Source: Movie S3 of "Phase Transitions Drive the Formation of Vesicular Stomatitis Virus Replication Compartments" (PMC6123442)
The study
The authors film the cytoplasmic inclusions where VSV makes its RNA, in living infected cells, and test their physical properties and which viral components they need.

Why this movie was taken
It is a fluorescence recovery after photobleaching (FRAP) experiment. Vero cells (African green monkey kidney) were infected with recombinant VSV whose phosphoprotein P, a polymerase cofactor, is fused to eGFP (rVSV-eGFP-P), and filmed about 4 h after infection at 37°C on a confocal microscope. The single greyscale channel is eGFP-P; brighter means more unbleached eGFP-P. A 488-nm laser bleached part of one inclusion, with the right half being the region followed; the first and last frames carry no mark showing which inclusion. There are 3 frames before and 45 after bleaching. The caption gives 28 frames per s, but whether this is acquisition or playback speed is unclear. No clock or scale bar is visible in those frames. A separate movie shows a GFP-tagged aggresome for comparison.

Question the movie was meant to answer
After part of an inclusion is bleached, does its eGFP-P signal change over time, and if so where and how fast?

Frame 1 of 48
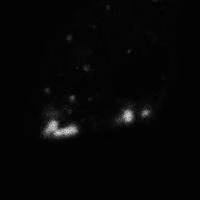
In this infected Vero cell, VSV has concentrated its phosphoprotein P into cytoplasmic inclusions, the compartments where viral RNA is made. From other work, P links the polymerase L to its template, the genomic RNA wrapped in nucleoprotein N, and keeps new N soluble until it coats nascent RNA. These multivalent contacts probably hold N, P, L and RNA together without a membrane, yet polymerase function may require P to bind and release repeatedly.

The experiment asks whether P can move. Bleaching part of one inclusion destroys eGFP fluorescence without removing P, so returning signal would mean unbleached P has entered. Rearrangement within the inclusion should dim its unbleached part as the bleached part brightens; exchange with cytosol could refill it without such a matching loss. A solid aggregate should stay dark.

Before bleaching, eGFP-P is already strongly partitioned: a few large inclusions far outshine the cytoplasm, although a dilute P pool could lie below the display range. One large inclusion is compact, while another is bent and elongated, perhaps two bodies touching or fusing; a still frame cannot distinguish these. The fainter puncta are probably smaller inclusions or individual ribonucleoproteins, or larger bodies partly out of focus.

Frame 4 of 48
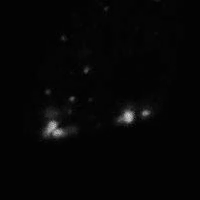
The laser has now destroyed eGFP fluorescence in the outer half of one arm of the bent inclusion. The large inclusions held steady through the three pre-bleach frames, then that half dropped abruptly to a faint remnant. This is photochemistry, not loss of P: the bleached protein is presumably still there, bound as before but unseen.

The half of the arm nearest the bend remains bright, so P had not evened out along the arm by this first post-bleach image. That does not make P immobile, because the bleach and frame times are unknown. The faint remnant could be incompletely bleached eGFP-P, out-of-focus signal or P that has already entered. The compact inclusion stays bright, making it a useful control for general bleaching.

Meanwhile, one small punctum drifts steadily while others barely move, and another fades before the bleach, probably leaving the focal plane. Whole particles can therefore move, which is separate from P exchange within an inclusion.

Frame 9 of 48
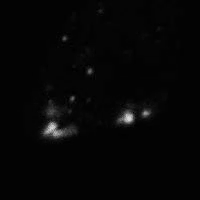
P is moving along the bent inclusion, from the unbleached half of the arm into the bleached half. Over these five frames the bleached half regains about 13% of what it lost, while P just inside the bleach border dims by about 15% and the sharp border softens into a slope falling toward the tip. The compact inclusion stays bright, so general bleaching does not explain the loss. Recovery of damaged eGFP alone would not dim the neighbour either.

The softening border fits rearrangement within the inclusion, and argues against a solid P aggregate. P probably releases and rebinds its partners as it diffuses, though the movie cannot show whether N, L or RNA moves with it. The arm largely keeps its outline, so P mixes without the whole body visibly flowing.

The loss near the border is smaller than the gain beyond it: the arm as a whole brightens by about 8%. Some unbleached P therefore probably arrives from elsewhere, such as the cytosol or parts of the inclusion outside the focal plane. The other lobe does not dim, so it is not visibly the source. Recovery is still far from complete.

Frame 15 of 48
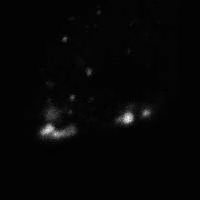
P keeps filling the bleached arm at almost the same pace per frame as before, so the recovery is not yet slowing. The tip rises to about half the brightness of the part nearest the bend, and the slope between them becomes shallower. Simple mixing of one closed pool should slow as the difference shrinks, so a steady pace hints that P also comes from elsewhere. In support, the arm as a whole is now about a fifth brighter than just after the bleach, while the compact inclusion holds its brightness.

The other lobe remains clearly brighter than the arm, with a step where they meet, and has not dimmed as the arm gained. The junction may therefore restrict exchange: the two may be separate bodies in contact, joined by a narrow neck, or merely overlapping in depth. If the arm drew only on its own unbleached P, it should level off at about half its original brightness even if all its P were mobile, so the final level will be informative.

The bright lobe also shifts outward and tilts, opening the bend. The structure is therefore deformable or being moved, perhaps by cytoskeletal forces, but the lobes do not visibly merge.

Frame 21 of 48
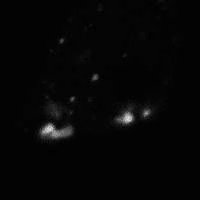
P is still moving into the bleached arm, which is far from even. The tip has reached only about 60% of the brightness near the bend, and the bleached half has regained roughly 45% of its lost signal, at a pace as quick per frame as before. The part near the bend no longer dims while the tip gains, and the arm as a whole is about a quarter brighter than just after the bleach. Mixing within the arm therefore cannot be the whole story: unbleached P probably also enters from the cytosol, across the junction, or from parts of the inclusion above or below the focal plane. The lobe beside it has not visibly lost signal, so it is not an obvious donor.

The arm also becomes shorter and stouter as its tip draws back toward the bend. A liquid body would shorten this way if surface tension were rounding it, but tilting out of the focal plane or cytoskeletal pushing would look similar. Tilting or compaction could also raise the apparent brightness, so not all of the tip's gain need be P arriving.

The hazy body beside the lobe fades without being bleached, probably by leaving focus, while one punctum keeps travelling through the cytoplasm.

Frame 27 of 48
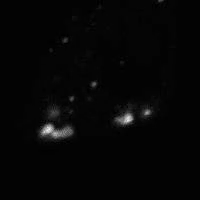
P continues to fill the bleached arm, now more slowly. The bleached half has regained a little over half of its lost signal, and its tip has risen to about 70% of the brightness near the bend, so a shallow gradient remains. The arm as a whole is now about a third brighter than just after the bleach, already above what its own unbleached P could supply if only that P were spreading out. This favours net entry of unbleached P, although the arm's shortening may concentrate some signal. The neighbouring lobe stays brighter across the step at the junction and has not dimmed, so exchange across that boundary still looks restricted, or the lobe is itself being refilled.

The unbleached compact inclusion is changing shape: its dim side extension broadens and brightens while its main peak softens. Its total signal stays nearly constant, which suits P-rich material spreading within the body better than a second body rising into focus.

The hazy body beside the lobe gathers into a rounder spot, supporting the view that its earlier fading was focus rather than loss of P. A mid-cell punctum drifts toward the large inclusions while its neighbour barely moves, so whole-cell drift is unlikely.

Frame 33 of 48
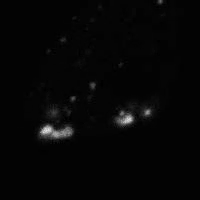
P is still slowly accumulating in the bleached arm. The bleached half has now regained about three fifths of its lost signal and the tip approaches the brightness of the base, at over 80% of it, so the gradient along the arm is nearly gone while the arm as a whole keeps gaining. Levelling along the arm and slow net entry of P thus appear to run side by side. The neighbouring lobe is still brighter across the step, but the gap narrows because the arm brightens, not because the lobe fades. That fits a supply from cytosol or unseen depth, with the junction still a possible barrier.

The unbleached compact inclusion keeps remodelling with little change in its total signal. Its side extension fills in, making the body broader and more even, and a small P-rich body gradually resolves at its edge over the last four or five frames. No punctum is seen travelling there, so the small body probably rose into focus or began to bud; a late-arriving inclusion about to fuse is also possible.

The mid-cell punctum now mostly jitters, as confined particles do, rather than continuing toward the large inclusions.

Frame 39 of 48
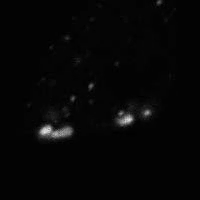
P is now close to even along the bleached arm: over these six frames the tip comes within about 5% of the part nearest the bend. The bleached half still gains, reaching roughly 70% of its lost signal, so recovery has not stopped as the gradient vanishes. The arm itself also changes shape. Its upturned tip and sagging middle straighten into a smooth, stout rod, which shows that it is deformable. Surface tension could smooth it, but cytoskeletal pushing or rotation in depth could too, and rotation might add a little apparent brightness.

The cleft between the arm and the brighter lobe persists. Two bodies touching, or joined by a thin neck, would look like this, so restricted P exchange between them remains plausible.

The small P-rich body stays beside the compact inclusion, slightly better separated, without fusing or leaving. This weakens imminent fusion, but does not separate budding from a neighbour at another depth.

The hazy body by the lobe dims again, probably through focus. Two upper puncta shift one way while another moves the opposite way, so these particles move independently of any whole-cell drift.

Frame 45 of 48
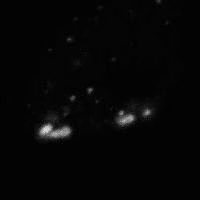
P remains evenly mixed along the bleached arm and creeps up a little further: its tip now stands near 80% of its brightness before the bleach. The arm as a whole holds about half as much signal again as just after the bleach, without visible loss from the lobe beside it. The gap to the brighter lobe has narrowed but not closed.

The arm draws back slightly at its tip while its base lies farther along the lobe's underside, and the lobe tilts more steeply. The two bodies now sit more closely side by side, yet the brightness step persists. If they truly touch, close contact is not enough for fast P exchange or coalescence. They may instead partly overlap in depth. The hazy body settles closer to the lobe, faint and out of focus.

The small P-rich body keeps its place against the compact inclusion, neither fusing nor leaving, which favours a stable neighbour or tethered bud over a passing particle.

The mid-cell punctum has resumed a slow, steady drift toward the large inclusions, so its earlier jitter was a pause rather than lasting confinement. Its close neighbour stays put and a dimmer punctum below slips sideways, so this is particle movement, probably cytoskeletal transport or local cytoplasmic flow.

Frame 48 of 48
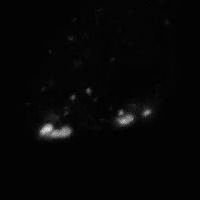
P stays nearly even along the bleached arm, and over these last three frames the arm gains nothing more. That is too short a stretch to prove a final plateau. The tip has returned to roughly three quarters to four fifths of its brightness before the bleach, which argues against a large immobile fraction: bleached P locked in place would have kept the tip darker. Most visible P in this arm therefore seems able to exchange, probably by repeatedly releasing and rebinding N, L and other P while the inclusion persists.

Taken together, recovery began at the bleach border within a few frames, reached half of the lost signal about 20 frames after the bleach, and levelled along the arm about 30 to 35 frames after it. Because the bleach removed about half of the arm's signal and the arm regained about half of that loss, mixing inside the arm was joined by P from elsewhere, with some help possible from reshaping. Without a reliable clock this cannot become a rate in seconds. The remaining step at the junction still fits restricted exchange, or overlap in depth.

The small P-rich body remains beside the compact inclusion without fusing, and the mid-cell punctum creeps on slightly. Fluid-like mixing inside an inclusion thus coexists with slow or absent merging between neighbours.

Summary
VSV concentrates phosphoprotein P in cytoplasmic inclusions. Other work shows that P there connects the polymerase to N-coated RNA and loads new N onto nascent RNA (PMC7307139), probably through multivalent, reversible contacts.

Before bleaching (frames 1–3), the two lobes of the bent inclusion were similarly bright. By frame 4, the laser had darkened the outer half of one lobe, the arm, removing about half of that lobe's signal. By frame 9, P was moving along this arm: its tip was recovering while the part just inside the bleach border dimmed. The bleached half had regained about 45% of its lost signal by frame 21, when a slope along the arm was still obvious, and about 55% by frame 27. Tip and base became nearly equal only around frames 36–39, and the gain continued to about frame 44. The arm ended dimmer than the other lobe but well above the level one closed pool would reach.

Meanwhile the arm shortened and straightened, the compact inclusion broadened at nearly constant total signal and gained a small neighbour by about frame 33, and one punctum travelled. P is therefore mobile inside an inclusion that persists and deforms.

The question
Yes, the bleached part regains eGFP-P signal, gradually and over most of the movie. Frames 4–9 show it starting from the unbleached base, which dims by about 15% near the border, so P redistributes within the arm. Mixing is not the only source: the arm as a whole gains about 50% after the bleach, recovering roughly half of what it lost, while the neighbouring lobe does not dim and the compact inclusion holds its total. Unbleached P probably also enters from the cytosol or from parts of the inclusion outside the focal plane; tilting and compaction may add to the apparent gain.

Half of the lost signal is back about 20 frames after bleaching, and about 80% about 40 frames after; the last few frames are flat but too few to prove a plateau. A large immobile fraction is unlikely. In the companion aggresome movie the bleached part stays near cytosol brightness through all 148 frames, so this return is a property of the viral inclusion. With no clock these frames cannot be turned into seconds. A later study of eGFP-P in VSV compartments measured a half-time of 12.3 s at 6 h (PMC7307139), and rabies P in Negri bodies had a first phase of about 5 s (PMC5498545). If 28 frames per s were the acquisition rate, the half-time here would be about 0.7 s, so 28 is probably the playback rate. One inclusion cannot show how general this is.

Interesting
1. *The junction between lobes keeps a brightness step through frame 48, though it narrows.* The lobes matched before bleaching, and the arm brightened without the other lobe visibly dimming, so P may cross the junction slowly, through a neck or between separate touching bodies. Confidence is moderate, because they may overlap in depth and the lobe could be refilled as it gives. Test: fast three-dimensional imaging, then bleaching one whole lobe.

2. *A small P-rich body sits beside the compact inclusion from about frame 33 without fusing or leaving.* It could be a tethered bud, or a neighbour whose fusion is slowed by viscosity or a surface barrier. Confidence is low, because it may have risen into focus. Test: longer volumetric filming, with membrane and N labels.

3. *One punctum moves toward the large inclusions, pauses, then continues, while its close neighbour stays put.* It could be a small inclusion or ribonucleoprotein. Other work finds that VSV ribonucleoproteins mostly hop between traps in random directions and only rarely move in a directed way (PMC7326962), so transport need not be purposeful. Confidence is high for independent movement, low for mechanism or destination. In the study's nocodazole movie, inclusions are rounder and mostly still, which supports a role for microtubules. Test: track many puncta with labelled microtubules, with and without nocodazole, and with an RNA probe to identify their contents.

